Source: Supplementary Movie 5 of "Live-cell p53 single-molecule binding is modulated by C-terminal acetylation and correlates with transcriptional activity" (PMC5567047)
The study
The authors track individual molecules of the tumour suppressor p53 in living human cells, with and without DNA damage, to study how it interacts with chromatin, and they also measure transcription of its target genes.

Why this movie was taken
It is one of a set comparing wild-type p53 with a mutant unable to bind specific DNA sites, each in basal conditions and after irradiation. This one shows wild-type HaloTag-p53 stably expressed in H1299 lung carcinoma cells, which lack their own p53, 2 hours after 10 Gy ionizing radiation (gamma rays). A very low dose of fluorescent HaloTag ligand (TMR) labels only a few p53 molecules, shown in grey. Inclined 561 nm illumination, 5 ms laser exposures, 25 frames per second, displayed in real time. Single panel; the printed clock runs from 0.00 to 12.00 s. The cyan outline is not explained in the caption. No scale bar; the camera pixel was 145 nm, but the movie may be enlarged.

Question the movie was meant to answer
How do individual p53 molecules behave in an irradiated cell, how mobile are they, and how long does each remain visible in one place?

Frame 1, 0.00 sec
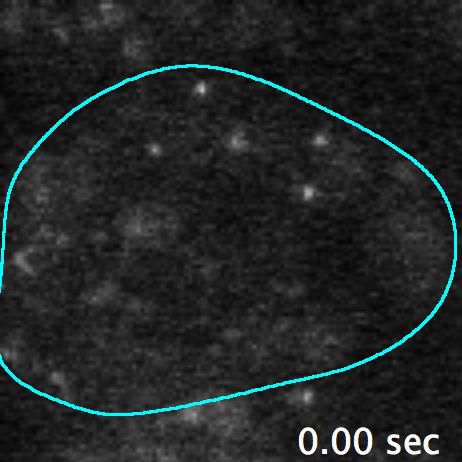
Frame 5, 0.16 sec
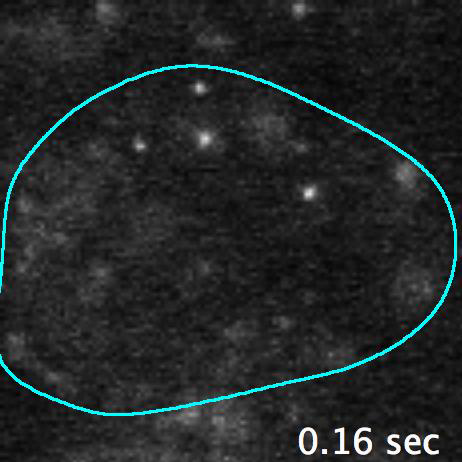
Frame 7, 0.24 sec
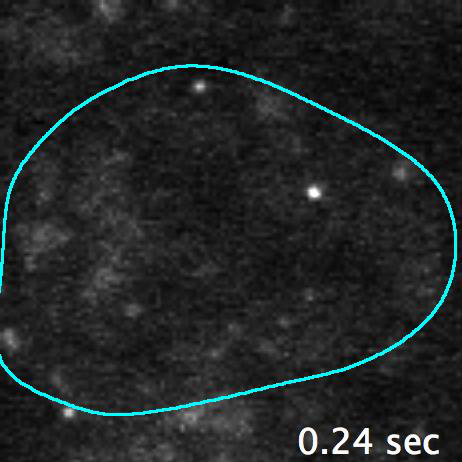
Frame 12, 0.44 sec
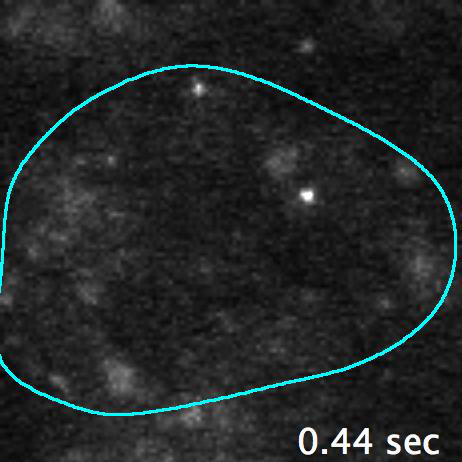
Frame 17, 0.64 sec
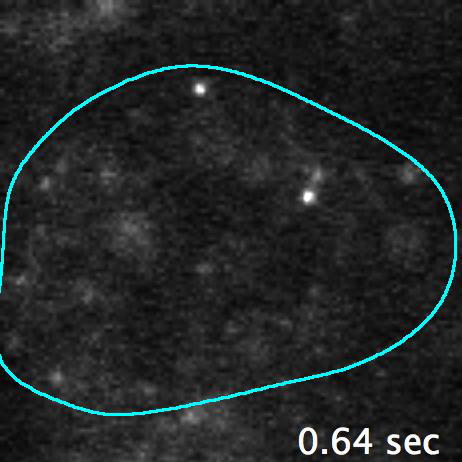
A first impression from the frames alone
Bright p53 arrivals land twice on places already marked by a faint fixed signal. Seen: a faint fixed spot at the centre gains a much brighter signal by 3.28 s, and the faint spot is visible again in the same place after the bright one ends near 6.0 s. A faint fixed spot in the lower interior is covered by a much brighter compact p53 from 8.64 to about 9.72 s, and a dim spot remains afterwards. Inference: two of the few bright stays of a second or more occur over older fixed signals. These could be sites that several p53 molecules use (clustered response elements, an accessible locus, a repair focus or a condensate). They could also be multi-dye complexes that blink, or chance overlap in projection. The central arrival was broader than the faint spot, so it may lie at another depth.

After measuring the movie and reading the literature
Bright p53 arrivals land beside faint spots
In one irradiated cell two bright p53 signals (2 of 2 pairs examined) do appear over older faint spots, but each sits about 0.2-0.3 micrometres away from its faint neighbour and one is out of focus, so they are not shown to use the same point; whether they share a chromatin neighbourhood or are near by chance is undecided.

p53 stops briefly on DNA. If several molecules stopped in turn at one point, that would be worth finding. The first reader saw two candidates in one irradiated H1299 cell.

What could not be tested comes first: depth, the identity of the faint emitters, a marked gene, and many cells. What counts against me: arrivals within 0.43 um of an existing spot exceed density-weighted chance in 4 of 4 movies (main 5 of 16, expected 1.61; others 3 of 11, 3 of 13, 2 of 7). Traces show most are one spot changing brightness; by eye only the two pairs at issue have the clean faint-bright-faint sequence. That judgement is mine, so a shared neighbourhood keeps about 25%.

The time course holds in 2 of 2. In the centre, a faint spot is joined by a brighter signal at about 3.26 s; it leaves at 5.75 s, the faint level returns and ends abruptly near 6.7 s. In the lower nucleus a faint spot is joined by strong compact p53 from 8.6 to 9.7 s and ends near 10.8 s. Abrupt loss fits single emitters; that they are labelled p53 is inferred.

The same-place claim fails in 2 of 2. I subtracted the faint phase and located the bright signal alone. The lower pair, both in focus, is 185-245 nm apart, with a shift at onset and back at the end. The central pair is 240-300 nm apart and the bright image is much broader, so it lies at another depth. Synthetic spots placed exactly on the faint ones returned at most 1.1 px (lower) and 2.1 px (centre), against 5-8 px measured. Even unsubtracted, the centroid jumps 5.6 and 4.4 px at onset against 0.6-1.6 px around it. The method does fail where a bright spot merely brightens slightly (false 6.6 px); these two steps are 4.6 and 2 times the faint signal, so the lower pair is the firmer case. The authors' localisation accuracy is 33 nm.

Near-overlaps also occur in the mutant that cannot bind specific sites and without irradiation, so nothing here points to response elements or damage foci. A two-dye complex should have its dyes nanometres apart. Both faint spots vanish about 1 s after their bright partner; by chance this has probability about 0.01, post hoc, n of two, and I cannot explain it.

The source analyses residence time and bound fraction, not site reuse, in Figures 1-5 and Supplementary Figures 2-3. The nearest known work, PMC10575952, reports p53 trapping at 100-300 nm and no visible wild-type clusters. My reading: two separate emitters close in projection, about 85%; shared site not shown.

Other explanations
(1) Shared chromatin neighbourhood or gene cluster 0.2-0.3 um wide: about 25%. For: 4 of 4 movies exceed the chance count and the losses are nearly synchronous. Against: different depth in the centre; near-overlaps also in the mutant that cannot bind specific sites and without irradiation; most hits are one spot changing brightness.
(2) One multi-dye p53 complex blinking: about 6%. For: steps up and back. Against: dyes in one tetramer would be nanometres apart (general knowledge); measured 185-300 nm.
(3) One dye changing brightness while moving: about 4%. Against: the position moves and returns at both switches in the lower pair (5.6 px at onset against 1.3-1.6 just before and after); focus changes and returns in the centre.
(4) Camera pattern, dust or drift: about 2%. Against: faint spots end abruptly, another (x176,y373) starts and ends within the movie, and the top reference spot moves a median 22 nm between 9-frame windows.
(5) True overlap with the central offset created by defocus: about 3% for the centre; it would still mean a different depth, and cannot apply to the in-focus lower pair.
Non-specific dye or autofluorescence could explain the faint emitters themselves; the authors' no-HaloTag control is in MCF-7, not H1299.

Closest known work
Nearest: PMC10575952 (opened, passages). Same: live single-molecule p53; trapping at 100-300 nm scale, bound molecules co-cluster with slow ones; wild-type p53 does not appear to form visible clusters. Differs: population statistics, other dye and cells. Nothing is left as established new; an unproved n=2 near-synchrony of loss remains.
PMC5567047 (source, opened): same movies, residence times and bound fraction.
PMC4381973 (opened, passages): stable Sox2 sites form 3D clusters; another factor, longer mapping.
PMC9090491 (opened, passages): long-bound SRF accumulates in clusters; about 10 min recordings.
PMC11301680 (not opened; abstract start): TMR switches often between bright and dark states.

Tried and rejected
First overlap count (main 10 of 17 against 1.1-2.1 expected) counted spots already rising before threshold. A check returned no output. A check (main 8 of 19 within 12 px against 1.99 density-weighted) contained duplicates; the de-duplicated count in a check replaces it but still includes self-brightening. The bright-only offset is rejected for events where the step is smaller than the spot already there (it gave a false 6.6 px). Could not be run: 3D depth, second-colour locus label, unlabelled or unlinked-dye H1299 control, many cells. Movies 1-3 (other cell line, frame rate) were not opened.

